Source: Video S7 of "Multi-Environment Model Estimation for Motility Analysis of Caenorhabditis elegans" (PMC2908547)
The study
The authors present MEME, image-analysis software that separates a nematode from its background and extracts its centreline ("skeleton"). From one image hand-marked by the user, it learns the pixel intensities of the worm and of local background regions. They test it on films of C. elegans crawling, swimming and moving in microfluidic devices.

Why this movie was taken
It is the example for "artificial dirt", a microfluidic substrate with pillars. The original film is Video 2 of Lockery et al. (2008), reanalysed here. The worm is wild type (N2), about 1 mm long; the raw image is greyscale and no fluorescent marker is mentioned. Three panels show the same moment: left, raw image; middle, MEME's binary segmentation (white = pixels assigned to the worm, black = background); right, the computed skeleton in red over the raw image. The file has 151 frames; the frame interval and scale are not given for this film.

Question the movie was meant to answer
How does the worm move and bend among the pillars, and how do the computed mask and skeleton compare with the worm in the raw image over time?

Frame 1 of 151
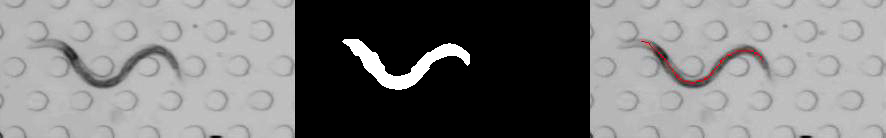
A wild-type C. elegans moves by passing dorsoventral bends along its body, and here it must do so in fluid among an array of pillars. From other work, 95 body-wall muscle cells in four longitudinal quadrants pull against a pressurised, elastic cuticle. Cholinergic motor neurons excite muscle on one side while GABAergic neurons relax the opposite side; B-type neurons drive forward and A-type backward crawling. Stretch feedback helps propagate each bend and could let the wave adapt to obstacles. The pillars can give the body solid surfaces to push against, somewhat as soil grains would, so the film tests how the wave fits this lattice and whether software can follow it.

At this moment the worm holds an S-shaped posture with two main opposite bends, each curving around a pillar, consistent with a crawling-like wave. One still frame cannot show travel direction or contact force. Both ends taper and are pale, so I cannot yet assign head and tail; the darker trunk probably reflects the granule-rich intestine. The mask and skeleton capture the trunk's bends but stop short of both tips, most clearly at the thin pale end beside the darkest segment, so they underestimate body length and miss bending there.

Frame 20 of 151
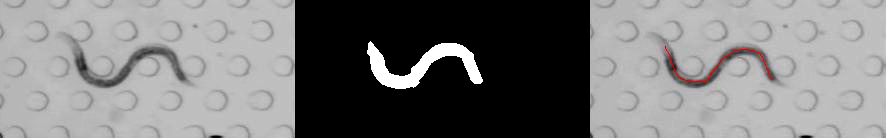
The worm slides along its own S-shaped path toward the end farther from the darkest segment, at first by about 0.6% of its length per frame and after about frame 11 at less than half that pace. The dark segment moves down toward the first bend and the opposite tip advances past its pillar, yet both main bends stay at the same pillars. Body passing through bends fixed in space is the signature of low-slip crawling: each stretch of muscle takes up the curvature of the stretch ahead, probably with pillar contact resisting sideways slip. From about frame 13 the leading tip also flares the opposite way, so a new bend is already starting there.

The trailing pale end does not simply follow. It swings sharply sideways between frames 7 and 9, deepening the bend beside the dark segment, then slowly hooks its tip outward again. Its clear, pharynx-like length and this swing suggest it is the head, which would make this a reversal, driven by A-type motor neurons in other work (PMC5780044); the identification remains tentative.

The mask and skeleton follow the trunk but miss most of that swing, because the transparent end is still left out.

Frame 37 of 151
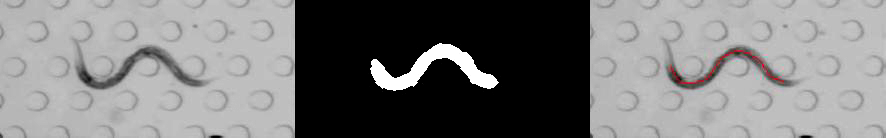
The worm barely advances at first, then speeds up from about frame 28 toward the end farther from the dark segment, and the leading end completes a new bend. Between frames 20 and 37 that end turns gradually from pointing steeply past its pillar to running almost level along the lattice, opening the outer limb of the second bend and turning the earlier flare into a third bend of opposite sign. Muscle on the opposite side has probably taken over there, so the wave is entering at the leading end, as expected for this travel direction.

The two older bends drift slightly toward the trailing end, suggesting some backward slip, though they stay near the same pillars. The trailing pale end is drawn in and loses its outward hook quickly, between about frames 28 and 34, as travel picks up. If it is the head, this is still a reversal; its now finely tapered look leaves forward crawling possible.

The mask and skeleton capture the new bend but broaden the leading end bluntly, and they omit even more of the trailing end, so its unbending goes unmeasured.

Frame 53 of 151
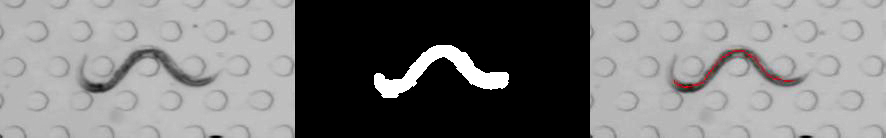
The worm keeps creeping toward the same end and deepens the bend it began there: the leading end goes from nearly level to curving slightly upward, while the dark segment slides farther into the first bend. The middle bend stays at its pillar, so the body is still largely following its own path, but the first bend drifts backward and outward, a sign of some slip.

The trailing pale end instead flips abruptly between frames 40 and 42, from pointing slightly outward to curling inward around the adjacent pillar, then is slowly drawn down. A second fast swing, independent of the slow trunk, favours this being the head and the travel a slow reversal. Head and neck muscles can probably bend it separately from the body wave, though release from a pillar could also explain the flip.

The mask and skeleton omit that curl. The flat bulge beneath the first bend at frame 53 has no counterpart in the body, so it is a segmentation error.

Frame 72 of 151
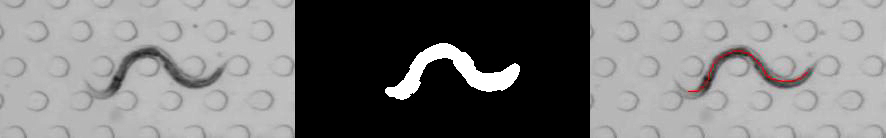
The worm is still travelling toward the same end, threading its trunk through middle and third bends that stay fixed beside their pillars. The dark segment leaves the lowest part of the first bend and climbs toward the middle bend, while the pale end is drawn into the first bend behind it. That first bend does not hold its place: it shifts by more than half a body width away from its pillar, and the pale end comes to lie alongside a pillar of the next row. So slip is small in the trunk but clear at the rear, where the thin end may be held less firmly. The leading tip curls farther up around its pillar, deepening the third bend, probably through sustained muscle contraction on its inner side.

The trailing end shows no abrupt swing this time. It gradually uncurls as it is drawn along, pointing mostly outward by frame 72. This passive-looking following fits a tail in forward crawling or a head in reversal, so it adds nothing to the case for a head.

The mask and skeleton track the leading curl better but broaden that end. At the rear the skeleton enters the pale segment only briefly, as a straight horizontal stub that misses its curve and tip.

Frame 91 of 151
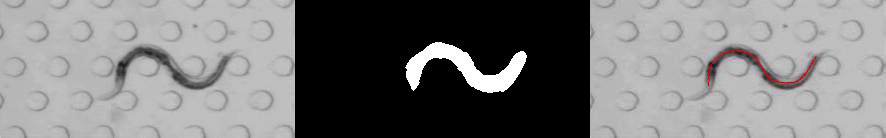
The worm keeps threading along its own track in the same direction, slowing somewhat after about frame 80. The dark segment climbs farther up the limb of the middle bend, while the middle and third bends stay at their pillars, so little motion is lost to slip. The leading end rises along its pillar, lengthening the third bend's outer limb. From about frame 76 its fine tip unbends; it is straight by about frame 86 and then tilts slightly outward, possibly the start of an opposite bend as muscle activity changes sides.

The trailing pale end loses its remaining hook and is drawn down and inward, so the first bend is running off the rear of the body. It again shows no swing of its own, which does not decide between head and tail. Its clear stretch, about a sixth of the body, is longer than the short, finer tip at the leading end, so a head at the rear remains the likelier reading, though unproven.

The mask and skeleton fit the leading bend better, but from about frame 81 they end near the dark segment. The skeleton's shortening there is a contrast failure, not body contraction.

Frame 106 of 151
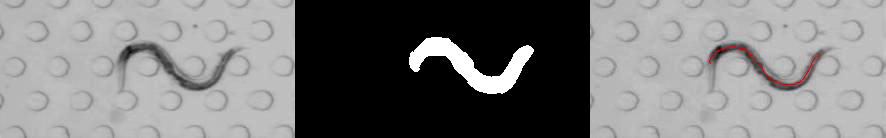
The worm keeps slipping along its own track in the same direction, now a little faster again, and the first bend runs off the rear of the body. The trailing pale end gradually changes from curving outward to hanging almost straight, while the dark segment climbs from the limb to the shoulder of the middle bend. That bend and the third stay beside the same pillars, so curvature is still passing along the body with little slip; muscle in the dark segment has probably begun taking up the middle bend's curvature.

At the front, the tip advances past its pillar and its outward tilt deepens from a few degrees to about 45°, so an opposite bend is now clearly forming there. The rear's smooth following again gives no evidence of independent head bending, so forward crawling and reversal stay unresolved.

The mask and skeleton retreat with the dark segment and omit the straightened rear, so they miss the first bend's disappearance; by frame 106 the mask also flattens the middle bend's crest.

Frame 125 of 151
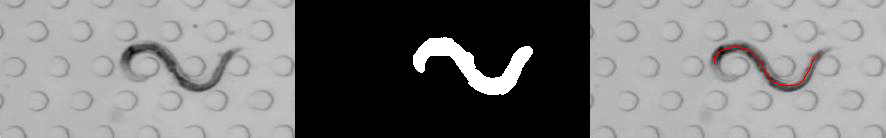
The worm slows to a stop by about frame 112 and bends its trailing pale end strongly, wrapping it around the pillar inside the middle bend. The end hangs straight at frame 107, swings inward within about a frame and curls beneath the pillar by about frame 115, then mostly holds that hook. The dark segment and the other bends move little while this happens, so the curl is not produced by the trunk dragging this end along. Muscle on its inner side is probably contracting, with the pillar perhaps guiding the curve. After about frame 118 the trunk and far tip begin to slip back toward the hook, by little more than 1% of body length.

This independent swing, and the broad, rounded tip it shows, favour the pale end being the head. The earlier travel would then be a reversal, now ending; in other work, long reversals are followed by a deep bend that reorients the worm and then by forward crawling (PMC4653917). A curling tail is not excluded.

The mask and skeleton stop near the dark segment, missing nearly all of the curl; their small changes there do not track it.

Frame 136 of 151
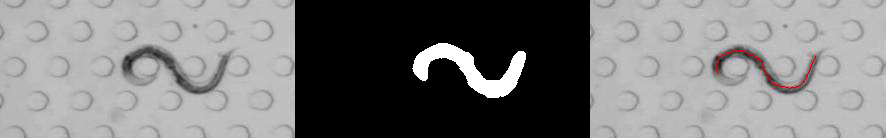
The worm has reversed direction and is sliding toward its curled pale end, feeding its trunk into the bend that end made first, by frame 136 at about half a percent of its length per frame, close to its earlier pace the other way. The opposite tip is gradually drawn back along its path while the dark segment slides down the outer limb around the pillar. The middle and third bends stay near their pillars, so the body is again following its own track with little slip. The pale end largely holds its hook as its tip edges farther around the pillar.

A deep bend at one end, followed by travel toward it, fits a head that reoriented after a reversal and now leads forward crawling. If so, drive has probably shifted from A-type to B-type motor neurons. A tail leading a new reversal remains possible.

The mask extends around the outer limb as darker body enters it and regains the middle bend's rounded crest, but the mask and skeleton still omit most of the hook. The skeleton's brief inward kink at frame 132 comes from a mask fragment, not from bending.

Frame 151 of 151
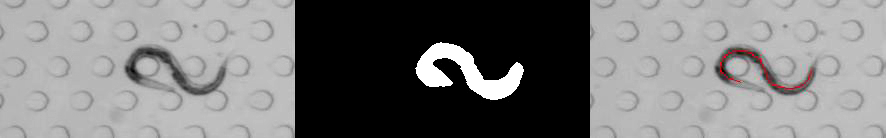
The worm keeps advancing toward its pale end, which now releases its hook and reaches out along a new line. The end stays curled beneath the pillar until about frame 141, then uncurls by frame 146 and extends nearly straight toward its own trunk. Muscle on the hook's inner side has probably relaxed, perhaps with opposing muscle active, though contact with the trunk or pillar could also guide it. Meanwhile the dark segment rounds the outer limb and the opposite tip is drawn back, while the middle and third bends stay near their pillars, so slip remains low.

An end that curls, uncurls and probes while leading fits a head in forward crawling after reversal, but its identity remains unproven.

The mask and skeleton now enter the pale segment but omit its tip. The mask's growing wedge fills fluid inside the bend, not thickened body. The skeleton briefly loses the opposite end at frame 141 and the whole outer limb with the dark segment at frame 142; both are tracing errors, as body and mask persist there.

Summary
A wild-type worm moves by passing dorsoventral bends along its body. In other work, motor neurons contract muscle on one side while relaxing the other (PMC6173582). Here the pillars probably resist sideways slip. The worm first slid toward the end farther from its darkest segment, covering about half a body length by frame 109. Its pace rose and fell between about 0.2 and 0.6% of body length per frame, slowest around frames 11–28. Its trunk threaded through middle and third bends that stayed beside the same pillars, while the first bend left its pillar by about a body width between frames 33 and 73 and ran off the rear by frame 106. The leading end began a new, third bend by frame 20, complete by frame 37, and an opposite one from about frame 85. The pale end swung abruptly at frames 7–9, 40–42 and 107–108, the last swing becoming a hook around a pillar by about frame 115. Travel stopped near frame 112, turned back after about frame 118, and carried the worm about an eighth of its length toward the hook, which opened by frame 146. The simplest reading is reversal, head bend, then forward crawling, but head and tail are not proven. Times are frame numbers, as the interval is unknown.

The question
The movie answers partly. It shows clearly that the worm moves in a crawling-like way, its body following its own track around the pillars (frames 1, 37, 91) and later moving back along it (frames 125–151). It does not show forces, speed in physical units or which way is forward. The mask and skeleton follow the dark trunk and its main bends well, but lose much of the transparent pale end, typically about a tenth of body length or more, including its swing (frames 7–9), curl (frames 40–53) and most of its hook (frames 115–136). The mask also adds false bulk: local bulges (frames 53, 151) and a trunk that grows about a fifth wider by frame 100 while the worm's own outline hardly widens. The skeleton breaks briefly (frames 141–142). Trunk bending is therefore usable; body length, width and end bending are not.

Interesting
1. The pale end bends independently of the trunk at frames 7–9, 40–42 and 107–115. This could be head steering during reversal. I am fairly confident it is the head, because its clear stretch is about a sixth of the body, as a pharynx would be, and its tip looks rounded, while the other end has a short, finer tip. In other work, head oscillation persists when body motor neurons are removed (PMC5780044). Finding the pharyngeal grinder at higher magnification would settle it, and calcium imaging of A- and B-type motor neurons would test direction of drive.

2. The trunk threads through bends held beside the same pillars, moving several times farther along its axis than sideways. The lattice may hold the wave in place mechanically, or touch and stretch feedback may adjust it. The low slip is fairly certain, its cause is not. In another post array, fast travel depended on post spacing and was lost in touch mutants *mec-4* and *mec-10* (PMC2430527). Repeating both tests in this lattice, with stretch-sensing mutants, could separate these.

3. The worm stops, hooks a pillar, then changes direction (frames 106–136). The hook could be a reorienting turn that the pillar limits or guides. The sequence is clear, but it occurs once, so causation is a guess. Many worms filmed with and without pillars, plus silencing of head motor neurons implicated in turning, such as SMD and RIV, would test it.

